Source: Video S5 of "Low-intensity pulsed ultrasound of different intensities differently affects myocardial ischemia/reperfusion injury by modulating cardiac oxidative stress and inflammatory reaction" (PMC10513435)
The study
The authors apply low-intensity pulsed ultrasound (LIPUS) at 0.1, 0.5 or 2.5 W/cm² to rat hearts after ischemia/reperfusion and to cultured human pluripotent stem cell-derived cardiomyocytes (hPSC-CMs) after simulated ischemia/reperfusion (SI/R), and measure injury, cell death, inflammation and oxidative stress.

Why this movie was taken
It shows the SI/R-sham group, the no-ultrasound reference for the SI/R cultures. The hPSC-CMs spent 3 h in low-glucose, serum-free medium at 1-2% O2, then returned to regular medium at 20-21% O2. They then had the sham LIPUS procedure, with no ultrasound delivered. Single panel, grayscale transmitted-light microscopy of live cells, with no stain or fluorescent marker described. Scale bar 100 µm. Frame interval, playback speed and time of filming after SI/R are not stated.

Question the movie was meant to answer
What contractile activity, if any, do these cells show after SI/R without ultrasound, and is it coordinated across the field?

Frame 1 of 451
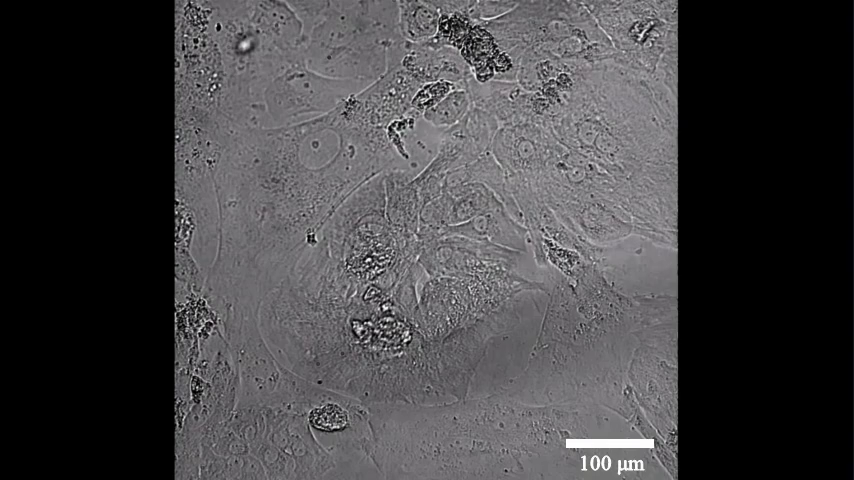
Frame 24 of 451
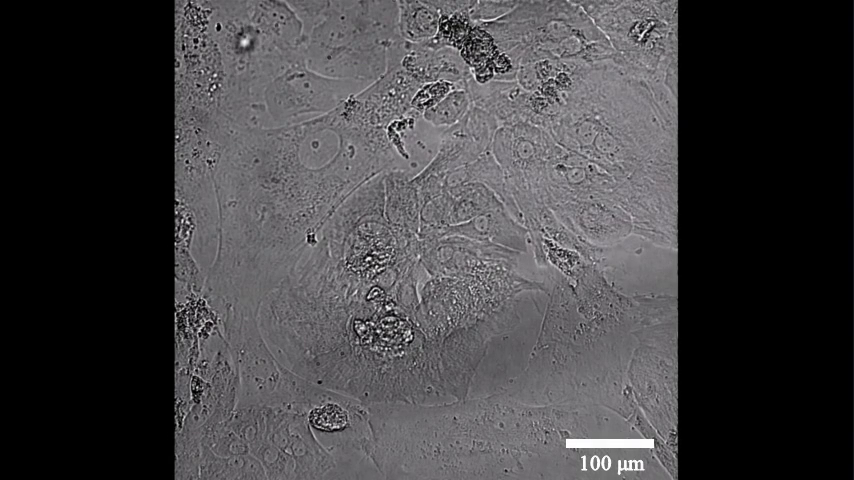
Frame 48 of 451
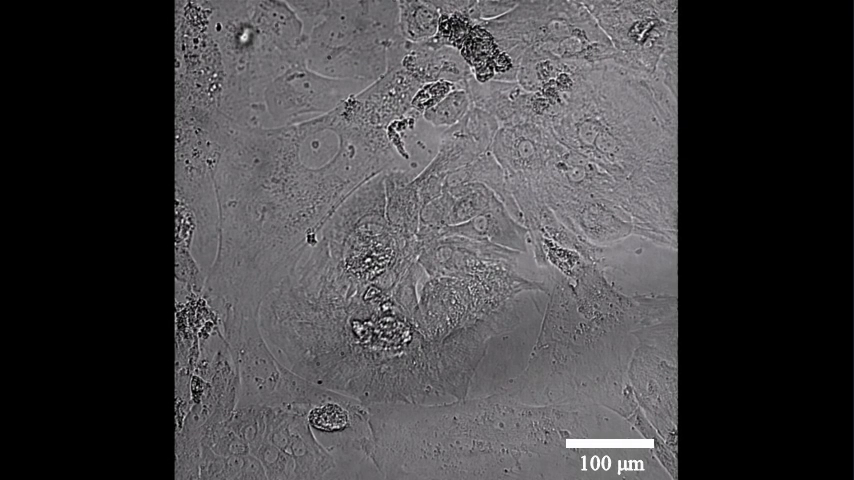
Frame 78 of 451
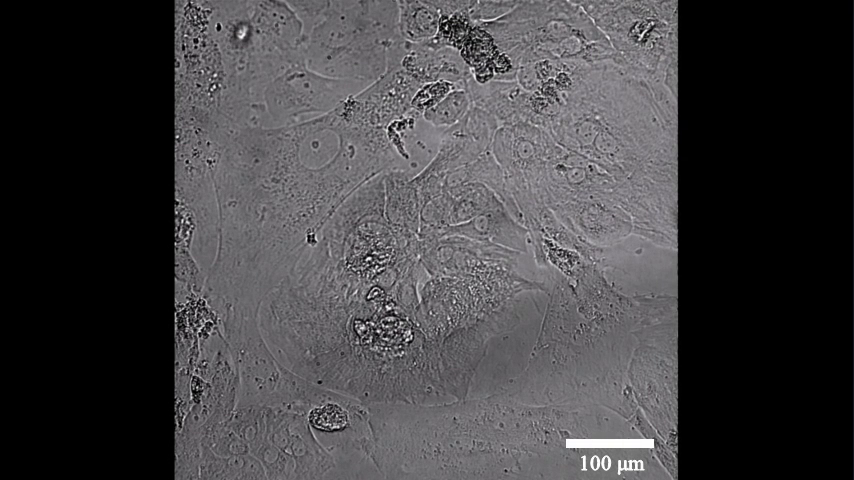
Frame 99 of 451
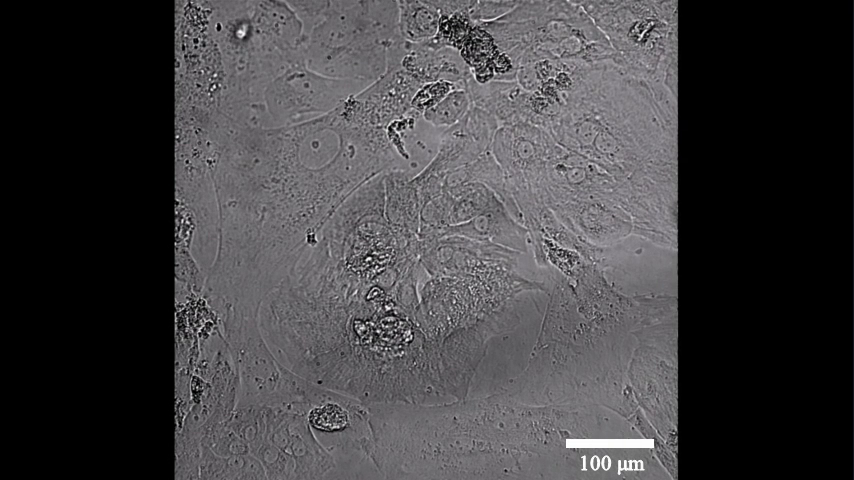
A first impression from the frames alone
Large central excursions fall on every second beat early in the movie: possible mechanical alternans. The notes record fragment excursions of about 2-3 µm at frames 1, 48, 93 and 138. Between these lie the beats at about 27, 70, 115 and 159; the two measured there are smaller (about 1.8 µm at 115 and 1.7 µm at 159). The large ones are therefore about 45 frames apart, or two beat intervals. The side group moves a similar 1.5-2 µm on most beats. Beat-to-beat alternation is a known sign of slow calcium reuptake or slow recovery of calcium release, so alternans confined to the central cells after SI/R would matter, and the summary read the size changes only as decline or sampling. The main rival is stroboscopic sampling. An interval near 22.5 frames would catch alternate beats half a frame apart in phase, and the spacings from 48 to 138 do alternate 22, 23, 22, 23. The pattern is not evident after about frame 160.

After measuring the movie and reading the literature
One heart-cell patch moves more every second beat
In a beating sheet of human stem-cell heart cells, one patch about 0.1 mm across moves further and relaxes later on every second beat than its steadily beating neighbours, and a weaker version appears in an untreated control sheet.

What could not be tested comes first. There is no calcium or voltage signal, no native frame rate and only one SI/R-sham field, so mechanism is open. One test went against the proposed meaning: the untreated control, Video 1, also has an alternating area. The alternation is therefore not evidence of ischemia/reperfusion injury.

What is seen is clear. The sheet beats about every 22.4 file frames. A central patch bearing a granular clump does not move the same way each time. Its fragment swings about 3 px (1.14 µm/px) at frames 1, 48 and 93 and 1.7 px at 138, but only about 1-1.4 px on the beats between, including those near 27 and 70.

Sampling was the main worry. The file repeats frames, and large beats carry four-frame holds 45 frames apart, two beats. I therefore used tissue outside the patch as the clock. Frames 48 and 160 agree within about 0.1 px in five outside regions, yet the fragment differs by 1.7 px. In relaxation, frame 30 shows the patch back at rest; frame 52, at the same outside phase, shows it 2.5 px away. Difference images light up mainly this patch.

The excess has the same sign in 11 of 11 even beats and exceeds the worst odd-versus-odd scatter in 8 of 11. It falls from 2-2.8 px to about 1 px or less; several late comparisons are within scatter and one odd-even pair shows none. So it weakens but does not stop at frame 160. Parity-shuffle tests beat every shuffle.

Videos 4, 6, 7 and 8 are negative. In Video 1 the late excursion of the top-left area is about 3 px on alternate beats and 2 px between, with one exception. That makes one of five other movies opened.

The best reading is local mechanical alternation. Convergence at the same edge in both beat types, weaker on odd beats, leans towards graded alternans. Odd-beat motion in another direction keeps a 2:1 response with passive dragging possible. Slow calcium reuptake is inference only.

The paper calls pulsation synchronous and plots no motion in Figures 2, 4, 6 or 8. The nearest paper opened, PMC11666346, induces alternans in hiPSC cardiomyocyte sheets with isoproterenol. What remains new is modest: a drug-free patch alternating among steady neighbours, seen without labels.

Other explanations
1. Sampling or held frames alone (about 4%). For: interval near 22.5 frames and holds every 45 frames fall on large beats. Against: phase-matched frames still differ 1.7-2.8 px in beats 0-6, outside regions about 0.1 px.
2. Codec failing to update odd beats (about 4%). For: low bitrate. Against: equally contrasty top and right clumps match across parity; the excess appears in frames before the hold (361, 406, 451).
3. Local 2:1 response: the patch fires every second beat and is dragged passively otherwise (about 30%). For: odd motion has another direction (about -1.1,-0.7 px against an excess of -2.4,+0.5) and returns with the neighbours. Against: odd beats still converge at the same edge. Not excluded.
4. Alternating timing, or a weakly coupled patch locked 1:2 (about 14%). For: the excess is late in early even beats but already present on the rising phase at 181; its size drifts. Against: parity holds for 21 beats.
5. Multiphasic contraction on rigid plastic (PMC9299844) may explain the complex path; it does not by itself predict parity (inference).

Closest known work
Nearest: PMC11666346 (opened, passages). Isoproterenol induces contraction and calcium alternans in hiPSC-CM sheets, with alternation inside single cells. Same: strong/weak alternation in human stem-cell cardiomyocytes. Left as new: no drug, one patch among non-alternating neighbours, read by label-free motion.
PMC4829862 (opened, passages): islands of discordant action-potential alternans in fibrotic, Cx43-reduced neonatal rat monolayers paced at 3.5 Hz. Same: islands. Differs: rat, voltage, pacing.
PMC9299844 (opened, passages): multiphasic hiPSC-CM contraction on rigid substrates; no alternans passage found by keyword.
PMC7893031 (opened, passages): hiPSC-CM hypoxia/reoxygenation; rate and field potential; no alternans passage found by keyword.
PMC5187597, PMC9792238, PMC8947267, PMC12515882: listing only, not opened.

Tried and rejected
Raw peak amplitudes: rejected because of frame holds. A check failed on a library argument. The first parity map gave Video 1 only 2 odd-lag pairs. Balanced pairs left Video 1 with unequal match quality, 7.62 vs 6.29. The first Video 1 tracking returned no output. Quality-matched pairing and tracking then showed that Video 1 does alternate, so my earlier view of it as unresolved and any SI/R-specific reading were dropped. Drift: scale bar fixed within 0.004 px. Not possible here: calcium or voltage imaging, native frame rate, more SI/R-sham fields.

